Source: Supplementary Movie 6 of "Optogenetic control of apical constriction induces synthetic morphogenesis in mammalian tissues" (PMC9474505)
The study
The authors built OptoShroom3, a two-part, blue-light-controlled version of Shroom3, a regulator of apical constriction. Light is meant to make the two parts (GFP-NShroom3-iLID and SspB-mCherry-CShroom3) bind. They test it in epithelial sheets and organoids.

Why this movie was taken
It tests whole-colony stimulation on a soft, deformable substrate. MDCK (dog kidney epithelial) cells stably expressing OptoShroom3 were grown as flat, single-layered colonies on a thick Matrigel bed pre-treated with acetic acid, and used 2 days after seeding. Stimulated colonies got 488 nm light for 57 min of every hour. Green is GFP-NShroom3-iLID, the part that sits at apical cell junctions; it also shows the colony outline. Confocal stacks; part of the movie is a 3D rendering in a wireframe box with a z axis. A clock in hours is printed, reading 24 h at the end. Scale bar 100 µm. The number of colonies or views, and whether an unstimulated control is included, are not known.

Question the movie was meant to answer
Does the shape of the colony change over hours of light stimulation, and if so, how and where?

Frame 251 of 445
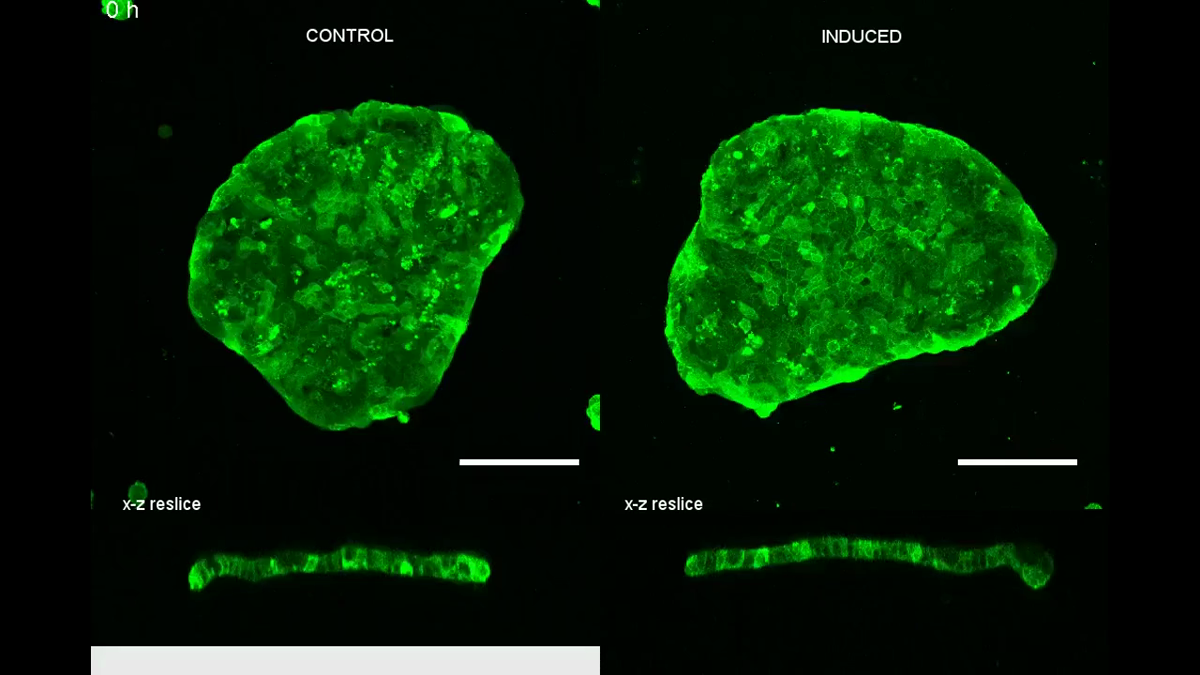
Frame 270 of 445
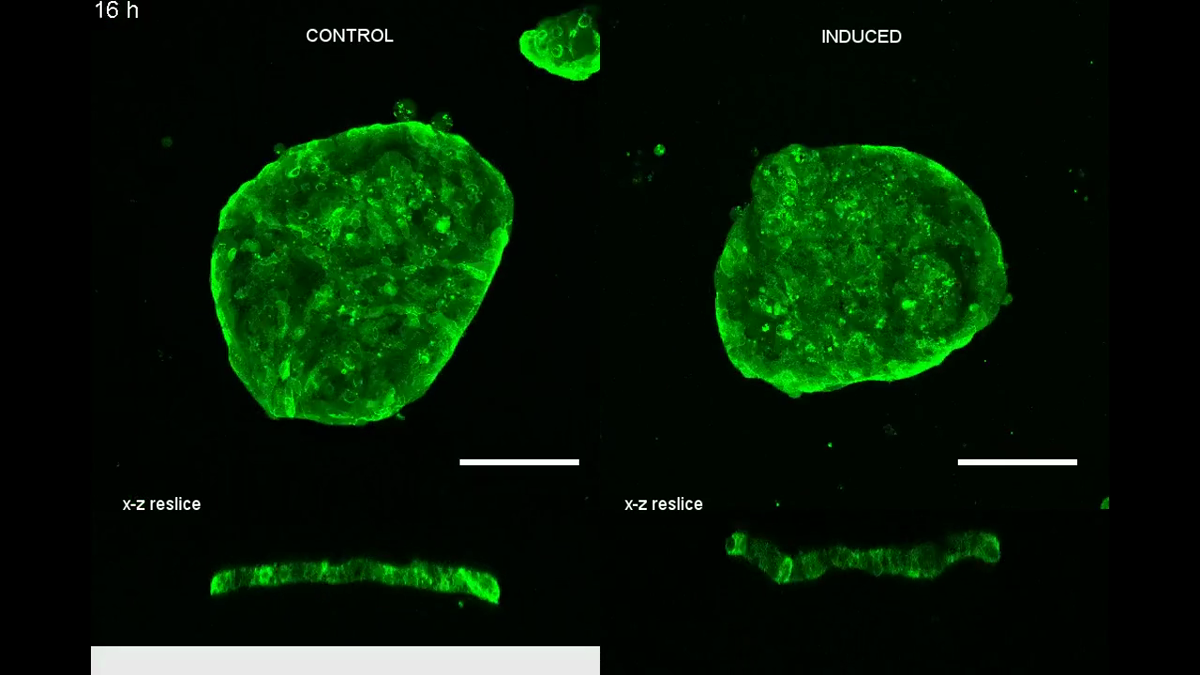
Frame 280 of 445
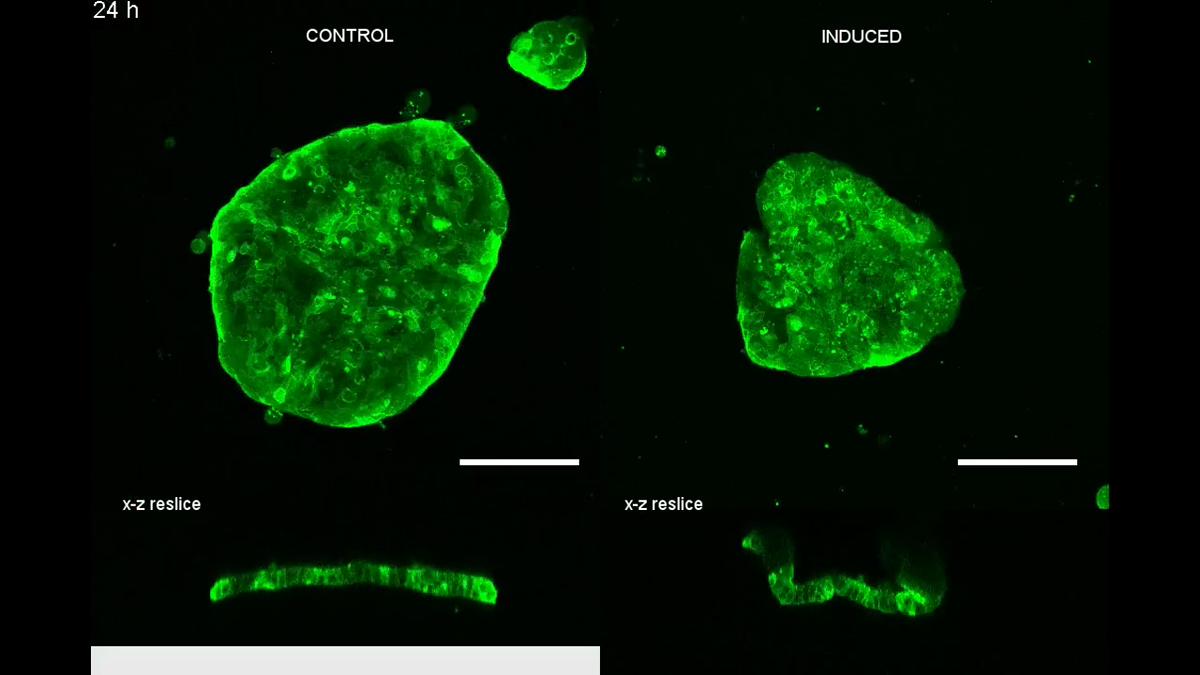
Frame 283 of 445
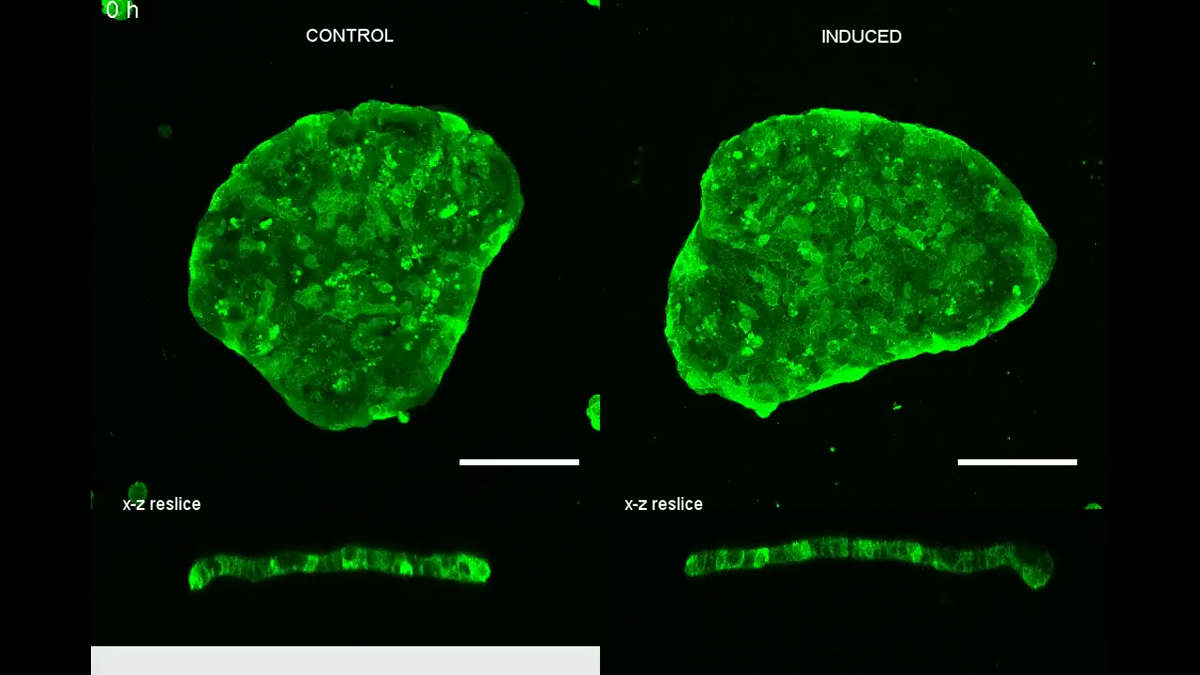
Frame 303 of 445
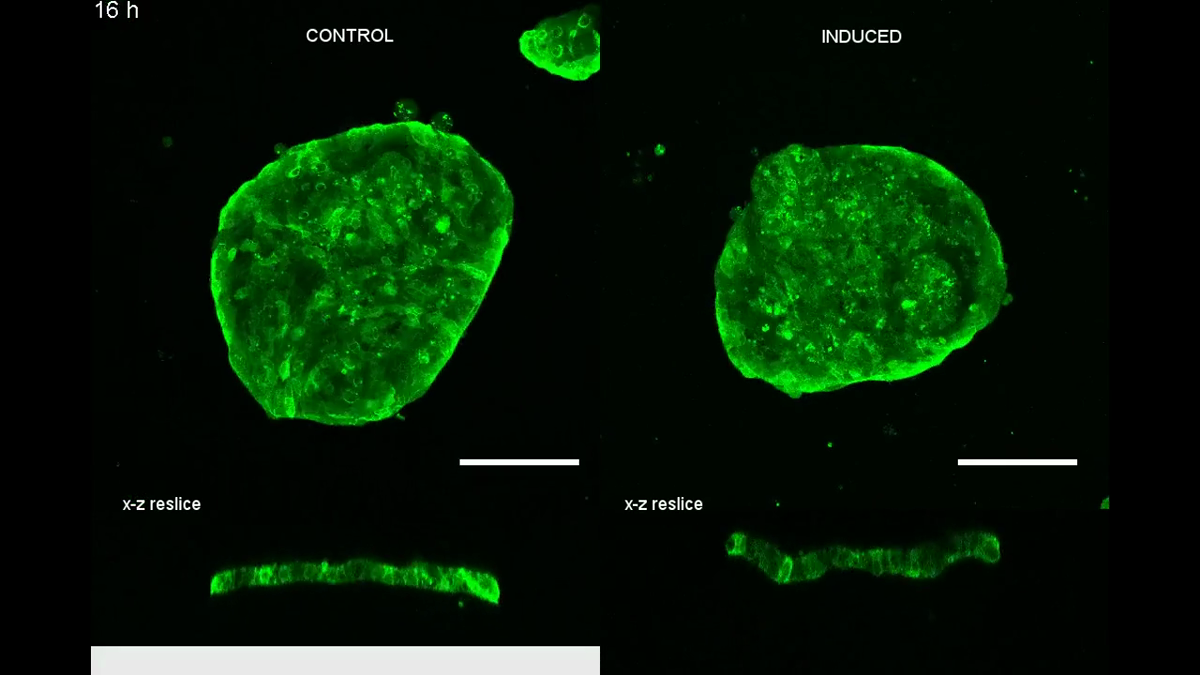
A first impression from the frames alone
Delayed step: slow contraction, then rapid rotation of the walls. Seen: from 12 to 16 h the induced section is a wavy sheet with modestly raised ends. By 20-24 h both ends are steep walls, although the light regime is constant. Established: iLID binding takes seconds and apical constriction in epithelia takes minutes to an hour, so molecular switching does not explain a lag of many hours. Inference: the sheet may cross a mechanical threshold (buckling, loss of basal adhesion or gel yield), after which the same tension produces a much larger shape change. The background does not predict a step.

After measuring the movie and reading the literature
Colony walls fold late, not all at once
In this one light-stimulated kidney-cell colony the edges move inward for about ten hours before tilting up into walls, but its two sides start hours apart, only 2 of the paper's 7 stimulated colonies show a clear late rise, and the authors already plot it, so a sudden sheet-wide mechanical threshold is not shown.

The tests that would show a threshold (gel stiffness, myosin, beads under this colony, frequent imaging) cannot be run here: the movie holds one stimulated colony imaged every 2 h.

The delay is real in that colony. Its section stays roughly flat for about ten hours and then both ends rise; the control's never do. A single late, rapid step is not what happens. The left wall begins tilting at 9-10.5 h and turns at a steady 4 degrees per hour to the end. The right edge, curled down at first, starts near 15 h and turns at about 9 degrees per hour. Only one of two edges is fast late, and its last two points are poor because the wall fades out of the imaged depth.

Some measurements favour a step. The left edge fits a kink better than a smooth curve, and loss of projected area doubles near 18 h. The area break disappears if the last two points are dropped, and the left kink then becomes a near tie. For the right edge and the two edges summed, smooth and broken fits are about equal, and simulated data show the test misses a true break in about a quarter of cases at that noise. Gradual acceleration is therefore not proven either.

Other colonies narrow the claim. In the bead movie the left wall is steep by 6-8 h and the right rim stands up much later, so edges start apart in 2 of 2 whole-colony movies. Of five locally lit colonies, two tilt from about 8 h, one later by eye, and two barely. The paper's Supplementary Fig. 10b already plots curvature for seven stimulated colonies: two rise clearly late, including this one, two rise from the start, one is mild, two are flat or noisy. Fig. 4d's kink at 16 h coincides with a dip in one noisy colony. I found no discussion of a lag in the text passages read.

My inference is that tension first shortens the sheet, whose midline falls from 287 to about 215 um by 16 h, and that each edge tilts when the gel beneath it gives way. Detachment is unlikely, since gel rises with the wall in the one bead colony opened and the authors say so. Whether gel flows slowly or yields abruptly is untested. Contractile MDCK sheets are known to deform Matrigel in a viscosity-dependent way, and two-phase folding is known in the fly. What is left as new is small: unequal edge onset.

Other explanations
1. Sheet-wide threshold or buckling: about 0.08. For: late rise in 2 of 7 colonies, area break at 18 h. Against: onsets differ between edges in 2 of 2 whole-colony movies; 2 of 7 rise from the start. 
2. Local yield or breakage of gel under each edge: about 0.17. For: left kink, right break, 29 um descent of the section base after 16 h, breaking points marked in Fig. 4g (another colony). Against: no beads here, 2 h sampling. 
3. Loss of basal adhesion: about 0.02. Against: gel carried with the wall in the 1 bead colony opened and the authors' text; not seen directly in this colony. 
4. Late rise of myosin or construct: about 0.05, untested; no marker. 
5. Artefact: affects the right wall at 22-24 h and the plan-view acceleration (upright walls vanish from a projection), not the left wall. 
6. Spontaneous folding or light alone: mean curvature of 7 unstimulated and 5 C450V colonies does not rise, though at least one unstimulated section has raised ends at 24 h.

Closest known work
Nearest: PMC9474505 (source, opened): same colony and the same delayed curve. 
PMC4571640 (opened, passages): MDCK on Matrigel form gel-filled 'tulip hat' structures by rim contractility, dependent on substrate viscosity. Same: cells, gel, slow substrate deformation. Differs: no optogenetics, mostly endpoints, no onset timing. 
PMC4149355 (opened, passages): MDCK sheets fold from the periphery under collagen overlay, immediately and at constant velocity, not slowed by ROCK inhibition. 
PMC8896829 (opened, passages): fly mesoderm, priming then rapid folding, bistability tested by acute myosin inhibition. 
PMC6018151 (search opening only): cell-free contractile sheets contract from the edge then buckle. 
Left as new: only the unequal onset of the two edges, unstated in the passages read, in 2 of 2 whole-colony movies.

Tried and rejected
First skeleton run cut off the left end of the induced colony; replaced by a check. First section mask clipped wall tops; only its areas in plan view and control bottom rows are used. Movie 7 skeletons took wrong branches at 12-18 h and often on the right; only left 0-10 h angles are used, the rest by eye. Movie 8 colonies c-e were too thin to trace, by eye only. Corrected from the first version: base drop is about 29 um, not 31-33; the kink in the left edge and the area break are now listed against the smooth reading. No stiffness, myosin or short-interval test was possible. Four searches found no timed fold threshold for OptoShroom3 sheets.

